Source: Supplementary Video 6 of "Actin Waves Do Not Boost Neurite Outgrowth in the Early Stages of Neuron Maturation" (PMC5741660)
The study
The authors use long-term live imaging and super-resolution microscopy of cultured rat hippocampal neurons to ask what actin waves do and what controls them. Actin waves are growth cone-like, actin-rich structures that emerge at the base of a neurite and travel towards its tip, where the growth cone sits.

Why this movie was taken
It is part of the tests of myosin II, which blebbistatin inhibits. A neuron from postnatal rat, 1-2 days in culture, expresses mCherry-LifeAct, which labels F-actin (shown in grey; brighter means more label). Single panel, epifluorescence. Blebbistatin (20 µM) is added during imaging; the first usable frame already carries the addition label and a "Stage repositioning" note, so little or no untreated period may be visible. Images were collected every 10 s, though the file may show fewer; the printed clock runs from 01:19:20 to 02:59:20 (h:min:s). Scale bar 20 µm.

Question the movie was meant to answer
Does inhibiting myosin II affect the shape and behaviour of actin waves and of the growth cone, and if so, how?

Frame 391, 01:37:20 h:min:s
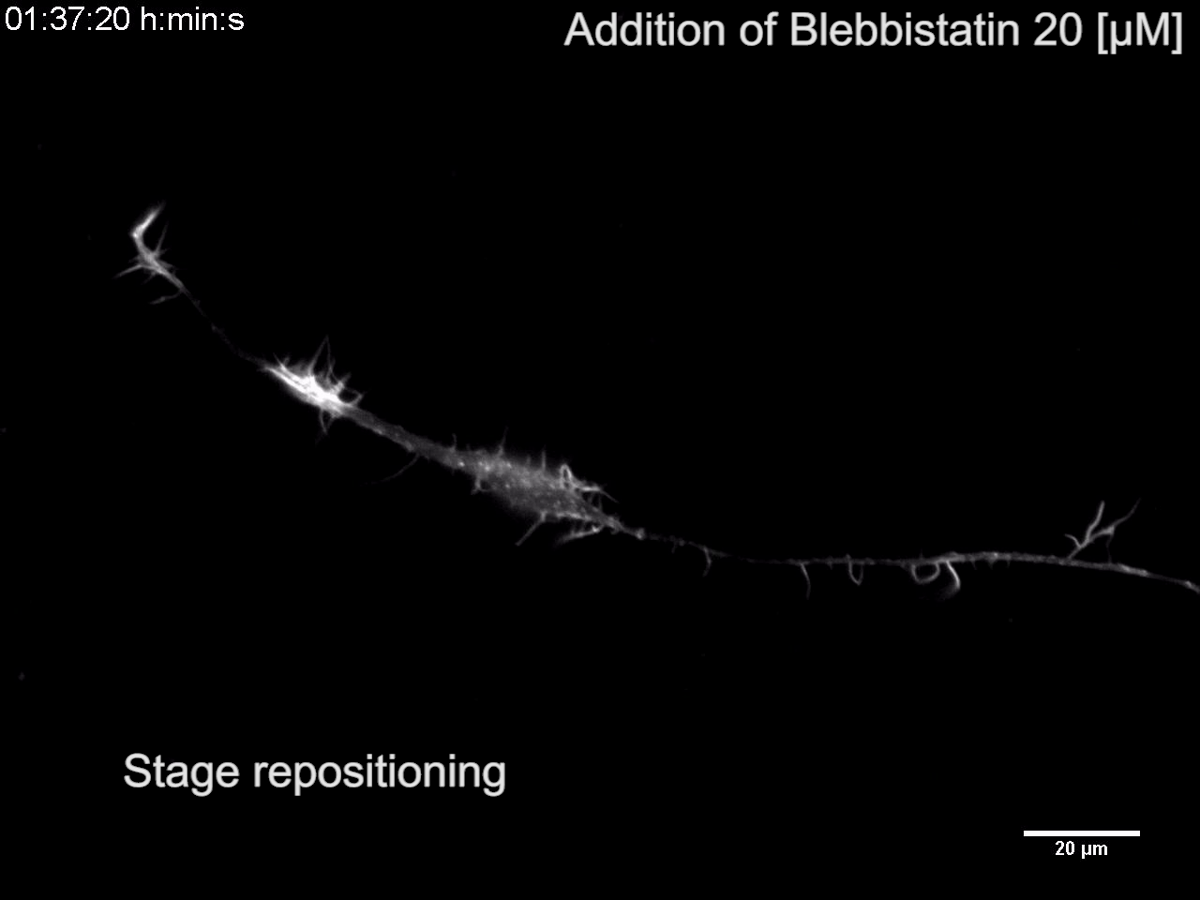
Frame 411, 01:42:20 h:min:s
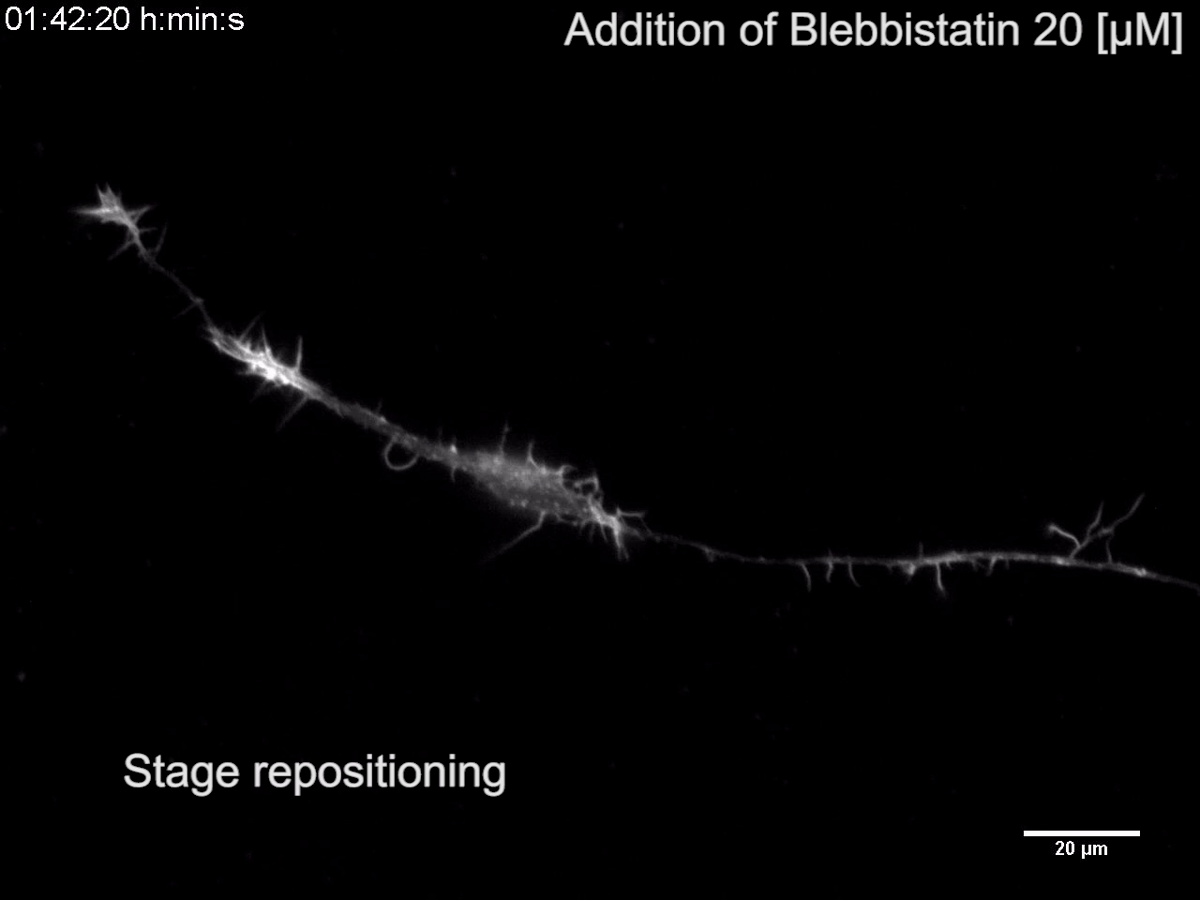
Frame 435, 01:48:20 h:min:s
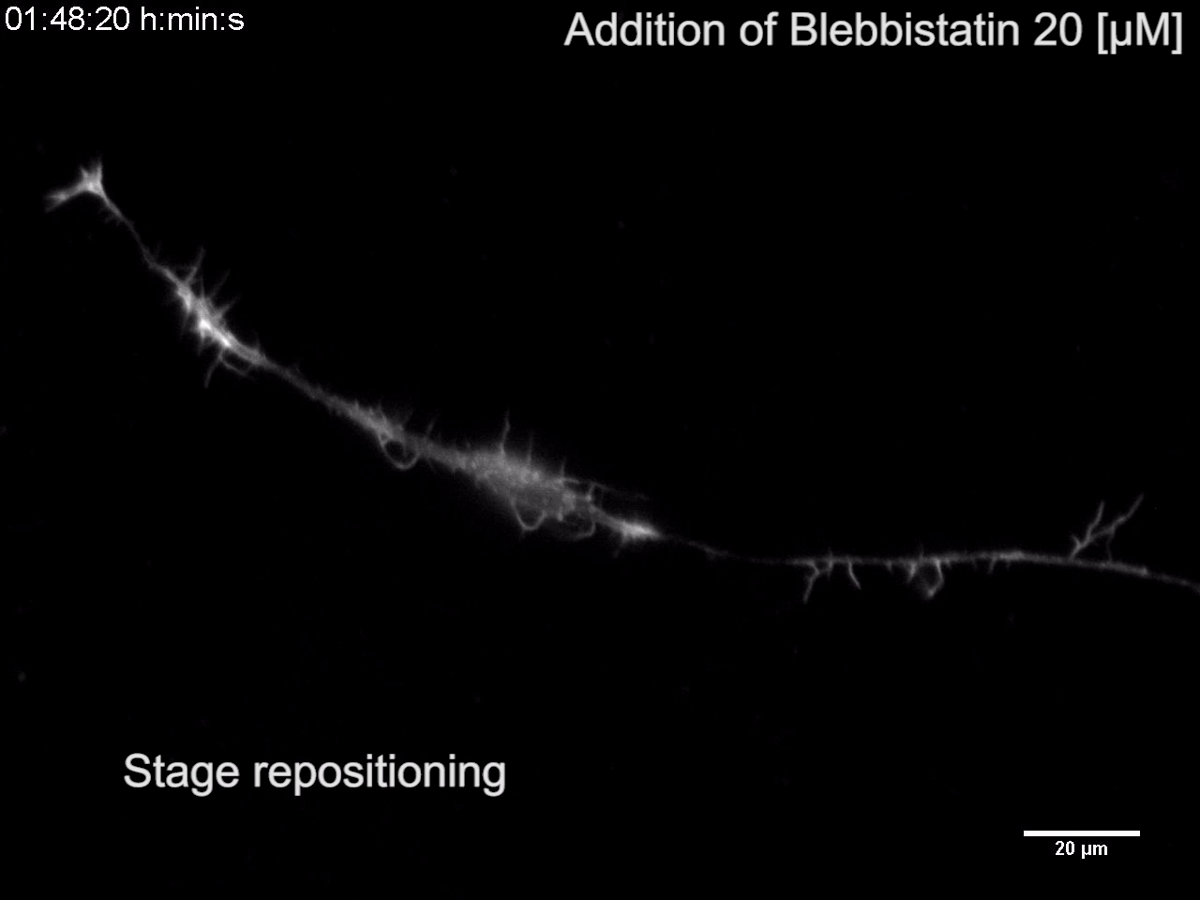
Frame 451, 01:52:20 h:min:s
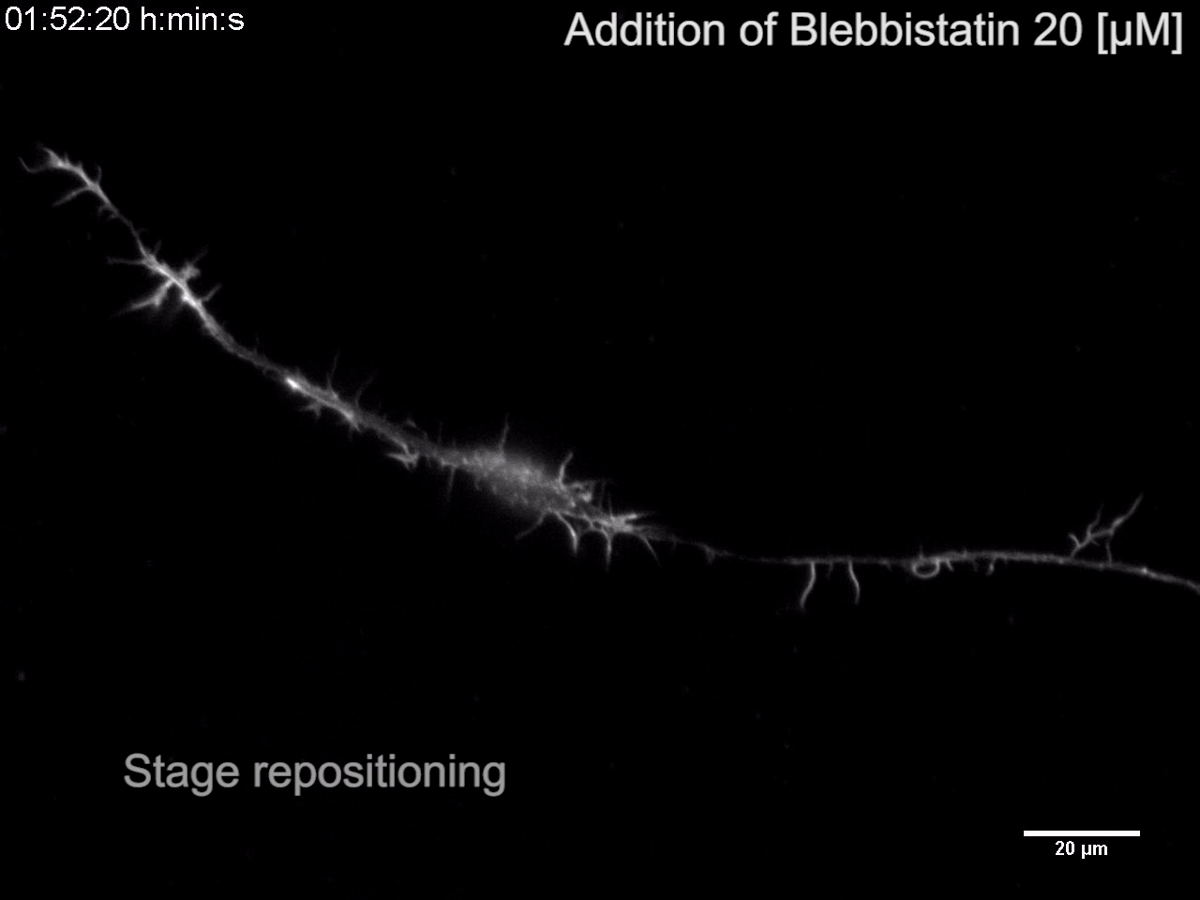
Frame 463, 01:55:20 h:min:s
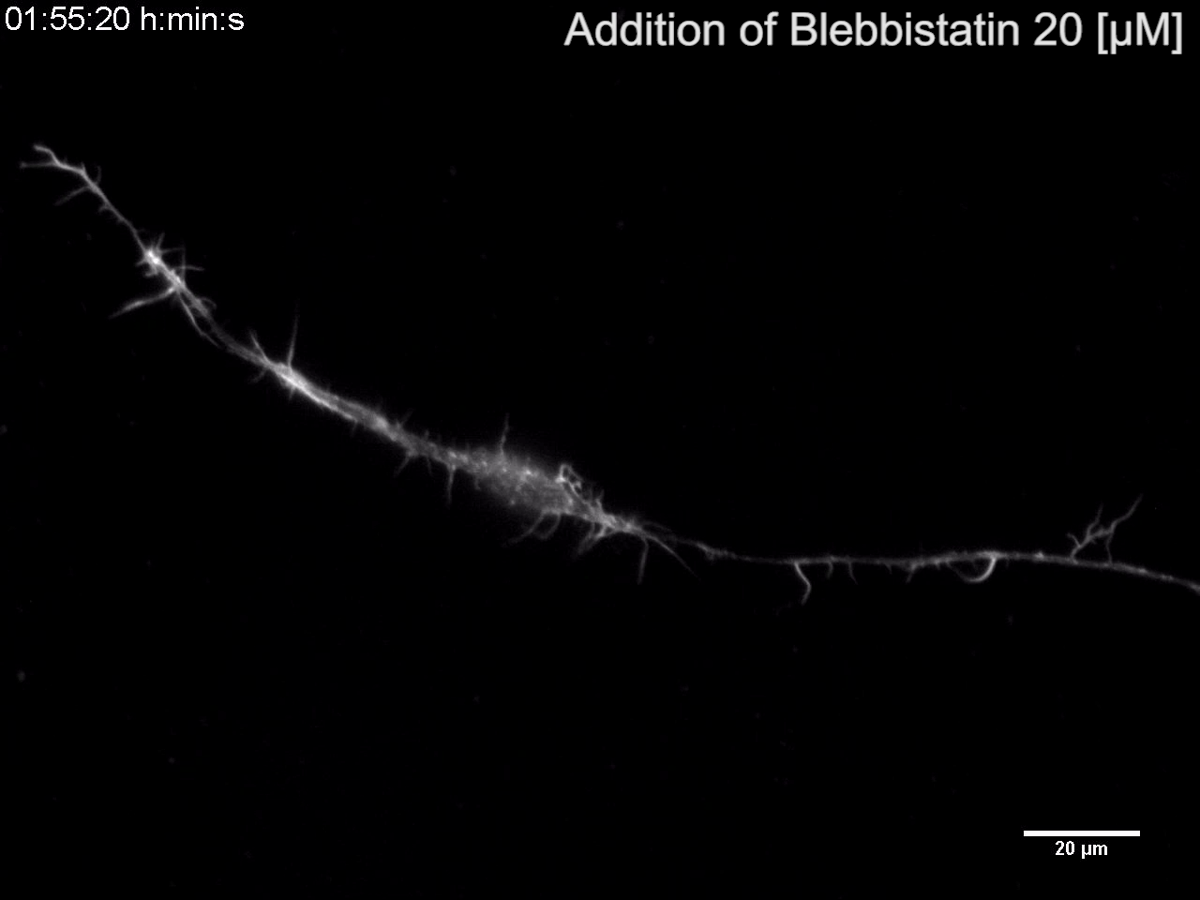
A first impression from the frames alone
Successive actin waves stall and recompact at the same place on the shaft. Seen: waves 2, 3, 4 and 5 each form their densest, spikiest body at nearly the same shaft position (frames 399-411, 467-490, 551-581 and 627-665), then move on. Wave 1 is also compact there at frame 319. From the sampled frames, the stay near this site is about 5 min for wave 2, 7-8 min for waves 3 and 4, and at least 10 min for wave 5. Waves 3 and 4 also linger near a distal point close to the fork. The notes treat pauses as part of each wave's own stepwise rhythm; a repeated location suggests that the shaft helps set them. Inference: a local adhesion, a change in shaft calibre or curvature, or a change in microtubule organisation could act as a gate. Compaction at a fixed site could also explain why waves regather despite blebbistatin. The lengthening stay is tentative because frames are sparsely sampled.

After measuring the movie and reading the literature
Actin waves brighten mid-neurite but do not stall
In a neuron treated with a myosin II blocker, four of five moving actin clumps were densest on the same middle stretch of one neurite, but no shared stop was found there; only the last clump clearly slowed.

Actin waves are growth cone-like swellings that creep from the soma to the neurite tip. The first reader proposed that, with myosin II blocked, successive waves stop and tighten at one place on the shorter neurite, as if the shaft held a gate. Causes could not be tested: adhesion and microtubules are not imaged, and there is one neurite with five waves.

The file includes over an hour without drug; the label appears at about 67 min. I corrected drift and built a kymograph along the neurite.

The density half holds. Four of five waves peak at 45-54 um; wave 1 peaks at 33 um. The signal is a broad hump that falls smoothly outward.

The stall half does not hold as a shared event. Two of five waves cross the place slightly faster than their own average and three are 11-16% slower. Cross-correlation gives 4.5-5.5 min per 10 um through the site and 5.5-6.5 min from 70 um on. For waves 1-4 the occupied time is as long or longer further out, because the body is about 10 um long. The reported stays equal transit times.

One result went against this: a centroid tracker finds longer dwell at 45-50 um in five of five waves. I therefore ran a deciding test. Constant-speed artificial waves given the real brightness pattern also show a small false slowing at the site, so a bright stretch pulls the centroid. Arrival times are immune to that pull, recover a planted 2-min pause, and give 0.88-0.91 of average dwell at the site. Flat-fielding still leaves a centroid excess at 45-50 um, so a weak effect is not fully excluded. Wave 5 is a true exception by both methods.

The bend that anchored the impression is where the growth cone sat before the drug. Waves do not slow on average at it. A second, distal slow place near 70-80 um appears in four of four waves by each method, but in different bins, so I do not claim it.

Individual events are clearer. Wave 5 lingers at 53-55 um as wave 4 turns back from 85-87 um, and they meet near 73 um. The paper plots this in Fig 7D, but the blebbistatin text does not discuss it. Interaction is untested.

Neither untreated neurite measured (0 of 2) shows a mid-shaft stall, although Video 1 has a slow launch zone near the soma. I conclude that, in this neurite, the fixed stall site is mainly a sampling impression over a real density gradient. Several treated neurites with adhesion and microtubule labels would be needed to settle the residue.

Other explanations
1. Weak local slow zone (about 15%). For: centroid excess in 5 of 5 waves at 45-50 um; the next wave in Fig 7D flattens near 50 um at about 172-180 min on the plot axis, probably after the movie ends. Against: arrival time shows no excess except wave 5; part of the excess is reproduced by brightness alone; site chosen after looking; whole-profile lock p 0.02-0.45 across centroid variants and 0.11-0.32 by arrival.
2. Gate at the bend. The bend (59 um) lies where the growth cone sat before the drug (tip edge 55-67 um to 70 min). Against: centroid dwell at 55-60 um is below average in 5 of 5 waves (0.70, 0.78 flat-fielded); arrival gives 0.97-1.02, so it is at least not a brake.
3. Slow launch: waves 3-5 become distinct only near 40 um; cf. Video 1. Could explain a residue; untested.
4. Wave-wave interference: wave 5 lingers while wave 4 moves back towards it. One event, cause untested.
5. Artefact: drift is small and corrected; gain steps at frames 649-651 and 699-701 fall around wave 5's slow stretch and cannot move a peak position, though they may alter its arrival times.

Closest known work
Nearest: PMC5741660 (source, opened): same movie; Fig 7D plots the same tracks and Suppl Fig 8 the slowing under blebbistatin; no site-specific pausing is claimed. PMC5372798 (passages opened): stripe width sets wave initiation, and material is concentrated or diluted at a width change; shares the idea that geometry matters, no fixed pause site in the passages returned. PMC4805541 (passages opened): waves drive microtubule growth; stalling there is induced by jasplakinolide. PMC12457675 (searched inside): no match for pause, stall, hotspot, reversal. PMC13538037 and PMC13400641 seen only as search hits. Left as new: nothing firm; only an unproven weak residue at 45-50 um and a density hump in one neurite.

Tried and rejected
Smoothness-penalised tracker: biased by its penalty and track ends. Centroid tracker: kept but found to be pulled by fixed bright stretches, so arrival time is preferred. Arrival time has its own limits: it smooths pauses over about 10 um, covers wave 5 only at 45-60 um, and gives a negative dwell for wave 4 at its turn-back with the widest window. Position-locking tests were unstable to settings. Stage-label detector failed. Bend as a brake: rejected. Video 2 not measured.

